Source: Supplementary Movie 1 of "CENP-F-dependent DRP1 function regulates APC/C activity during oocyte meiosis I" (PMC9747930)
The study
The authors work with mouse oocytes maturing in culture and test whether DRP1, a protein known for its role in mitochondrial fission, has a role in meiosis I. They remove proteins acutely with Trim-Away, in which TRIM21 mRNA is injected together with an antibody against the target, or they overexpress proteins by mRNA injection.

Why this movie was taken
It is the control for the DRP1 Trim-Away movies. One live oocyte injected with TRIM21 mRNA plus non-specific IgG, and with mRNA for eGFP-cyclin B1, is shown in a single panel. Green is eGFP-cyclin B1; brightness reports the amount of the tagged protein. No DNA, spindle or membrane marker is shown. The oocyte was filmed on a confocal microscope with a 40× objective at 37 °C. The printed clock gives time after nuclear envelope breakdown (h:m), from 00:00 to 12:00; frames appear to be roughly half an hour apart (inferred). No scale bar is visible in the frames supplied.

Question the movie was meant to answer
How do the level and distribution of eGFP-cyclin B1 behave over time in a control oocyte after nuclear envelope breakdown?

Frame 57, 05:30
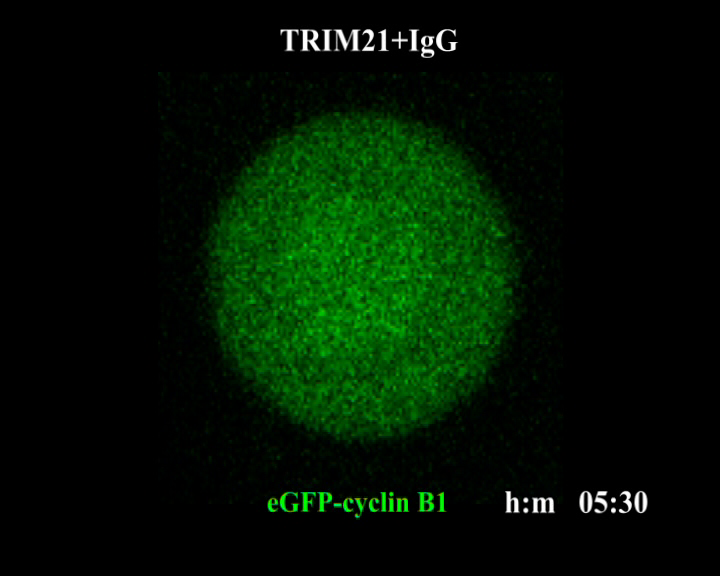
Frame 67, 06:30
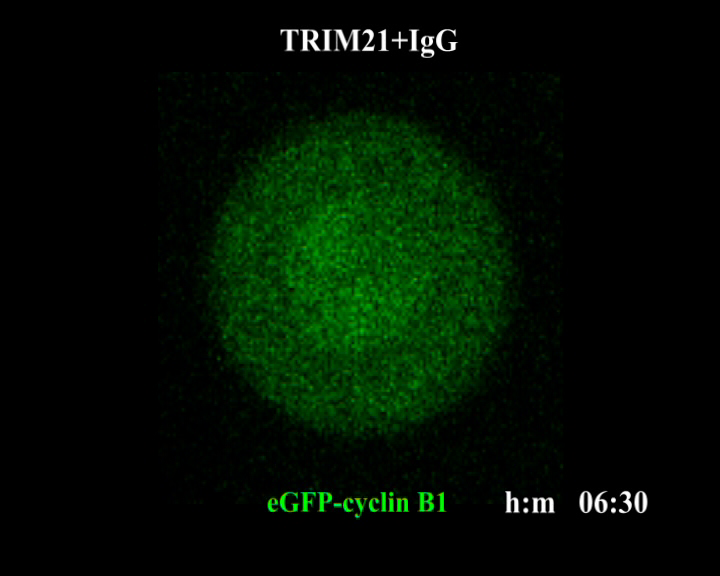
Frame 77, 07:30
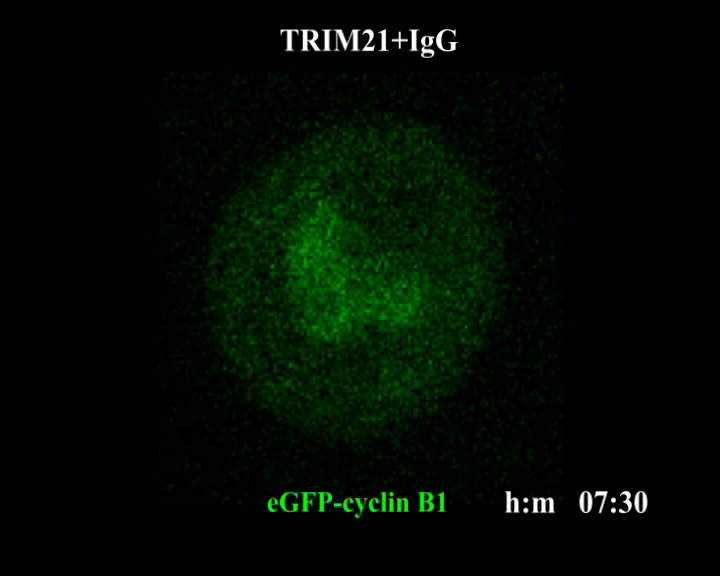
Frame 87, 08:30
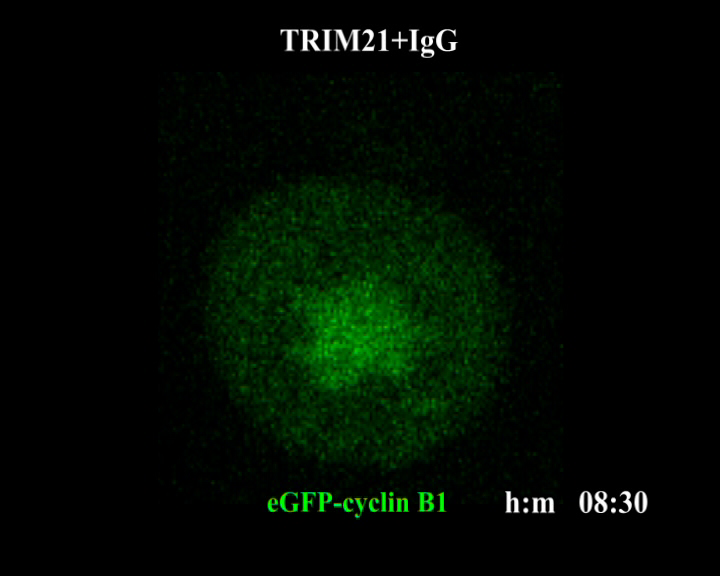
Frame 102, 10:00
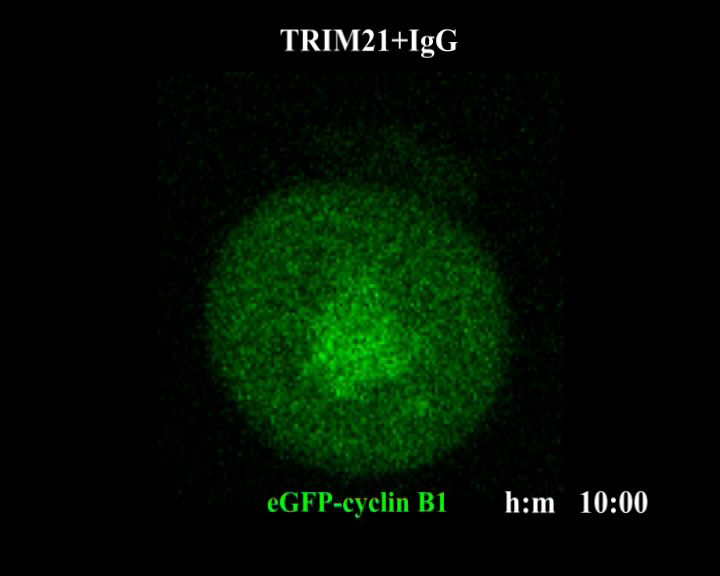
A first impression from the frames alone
Two-armed cradle collapses into one compact mass around the time of probable anaphase. Seen: a broad bright region at 06:30 becomes a bent two-armed shape by 07:00-07:30 around a gap as dim as ordinary cytoplasm. By 08:00-08:30 it has become one compact mass farther from the extruding end. The change takes one or two intervals and coincides with the cyclin minimum and the drawing-in of that end of the cell. Established: mitochondria surround the meiosis I spindle and crowd behind it as it migrates in mouse oocytes. Inference: the gap may be a negative image of the spindle, and the collapse may show organelles losing their spindle scaffold or being swept back so they stay in the egg. Since the study concerns a mitochondrial fission protein, this rapid clearing of the division path in a control is a step worth comparing after DRP1 loss.

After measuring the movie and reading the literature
Bright cradle closes into clump as egg divides
As a mouse egg makes its first uneven division, a bright cradle seen with a cyclin B1 tag closes into one clump that stays in the egg; by its shape it is probably the known coat of internal membranes around the division spindle, but nothing in the movie proves that.

The claim I keep is narrow. In 3 of 3 control oocytes with eGFP-cyclin B1, a bright interior region becomes a smaller mass that stays in the egg as the first polar body forms. A cradle or ring around a gap comes first in 2 of 3. What the structure is, and what closes it, was not tested: the movies carry no organelle, spindle or DNA marker and no z-stacks.

In the main movie the two-armed shape is present at 7:00-7:30 and a compact mass by 8:30. Solidity rises 0.72, 0.84, 0.87, and the arms stand about five spatial SDs above cytoplasm. Three measurements narrow the first account. The gap reaches cytoplasm level only at its floor. About two-thirds of the apparent retreat is the whole oocyte shifting; the net move is about 0.15 radius. And the arms do not arise suddenly: cytoplasm falls 65% while the mass dims less, so a structure already there is unmasked and then packs together.

Movie 13 gives the clearest sequence, ring to crescent to mass, about three hours later, with a gap darker than cytoplasm. Movie 5 shrinks and moves back, but with no clear gap and no rise in solidity. In one nocodazole oocyte lacking DRP1, cyclin falls and the ring keeps its shape. That suggests cyclin loss alone is not enough, but DRP1 is also missing and the fall is smaller; a ring without microtubules also argues against a simple spindle scaffold.

The first reader leaned to mitochondria. The paper's stains fit ER better: ER-Tracker shows a ring around the chromosomes at meiosis I and a compact mass with strands at meiosis II in TRIM21+IgG oocytes, while Mito-Tracker is broad or peripheral (Supp. Fig. 10). This is a match by eye between different oocytes, and one other ER control at meiosis II looks different. I put an ER-rich spindle coat at about 70%. A change of optical plane is not excluded.

An ER ring around the meiosis I spindle is already known from live imaging (PMC3637269). The source paper prints what look like these frames in Fig. 5d, labelled half an hour later than the movie, but plots only intensity. Supp. Figs. 8 and 9 were not opened. What is left is a known organelle change seen with an unexpected reporter. Fixed autofluorescence does not fit, since the signal grows with the tag. Whether cyclin B1 is protected there is open: the mass signal held to the cyclin minimum in 2 of 3 controls and fell in the third. ER, tubulin and DNA markers in z-stacks every few minutes, with free eGFP as control, would settle it.

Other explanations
(1) Mitochondrial coat (first reader's emphasis), about 12%: mitochondria surround the ER layer around the MI spindle (PMC6959240), so a contribution is possible; against, the paper's Mito-Tracker pattern differs at 6, 7.5 and 10 h, though a faint ring is seen at 4 h (Supp. Fig. 10b). 
(2) Change of optical plane or 3D rotation, about 12% as the whole account: the cell shifts about 40 px during extrusion, there is no z-stack, and excess is not conserved in Movies 5 and 13. Against: same order in 3 of 3 controls, and in Movie 13 the lower edge hardly moves (466 -> 463, 10:00-12:30) while the mass does. Not excluded for the arms in the main movie. 
(3) Arms are spindle-bound cyclin B1, about 5%: against, dark-centred ring in Movie 13 and a ring in nocodazole. 
(4) Fixed autofluorescence unmasked by cyclin loss, about 1% as the whole account: against, peak rises with cyclin again (main 107 -> 186, 8:00-12:00) and excess rises 192k -> 748k in nocodazole. A minor autofluorescent share is not excluded. 
(5) Cyclin loss itself causes collapse: disfavoured by 1 of 1 oocyte, with the confounds above. 
(6) A general volume or path-length effect of any soluble tag: not tested; in the figure mCherry-securin looks diffuse with at most a faint bright centre, but I did not measure it.

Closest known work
Nearest paper opened: PMC3637269 (passages): live ER-Tracker every 30 min in mouse oocytes; dense ER ring around the MI spindle, kept during migration, cortical clusters near polar-body extrusion. Same: ring and timing. Differs: direct ER label, no cyclin B1; I found no description of a ring closing into a central mass in the passages read, but I did not view its figures or videos. It cites FitzHarris et al. 2007 on ER, cytoskeleton and dynein (not opened, may already describe the collapse). PMC6959240 (passages): ER-like vesicles outside the spindle with mitochondria outside them; earlier stage. PMC6168559 (passages): Cdk1 inactivation and post-anaphase spindle movement per its abstract; the organelle words searched gave only references. Search results only: PMC4860859 (ERLIN2, an ER-microtubule protein that stabilises cyclin B1), PMC11095938. Left as new: only that eGFP-cyclin B1 outlines this structure through cyclin destruction.

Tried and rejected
Saturation: 255 values in the first check came from printed text; none in the oocyte in two movies. Splicing: only regular held frames. My first montage labels were half an hour late (00:00 is held twice); corrected. The first segmentation failed on one movie and was redone. 'Swept far back' narrowed: mostly whole-cell shift in the main movie; Movie 5 shows a real relative move (-0.10 -> 0.31 radius from the centroid) and in Movie 13 the mass goes from row 295 to 349 with a steady lower edge. Strict conservation of the mass signal dropped: Movie 5 falls 677k -> 302k (8:00-9:30) and Movie 13 is irregular. DRP1 effect dropped: one oocyte, its mass is fragmentary (solidity 0.32-0.49) even before division, and the paper reports no gross ER change.

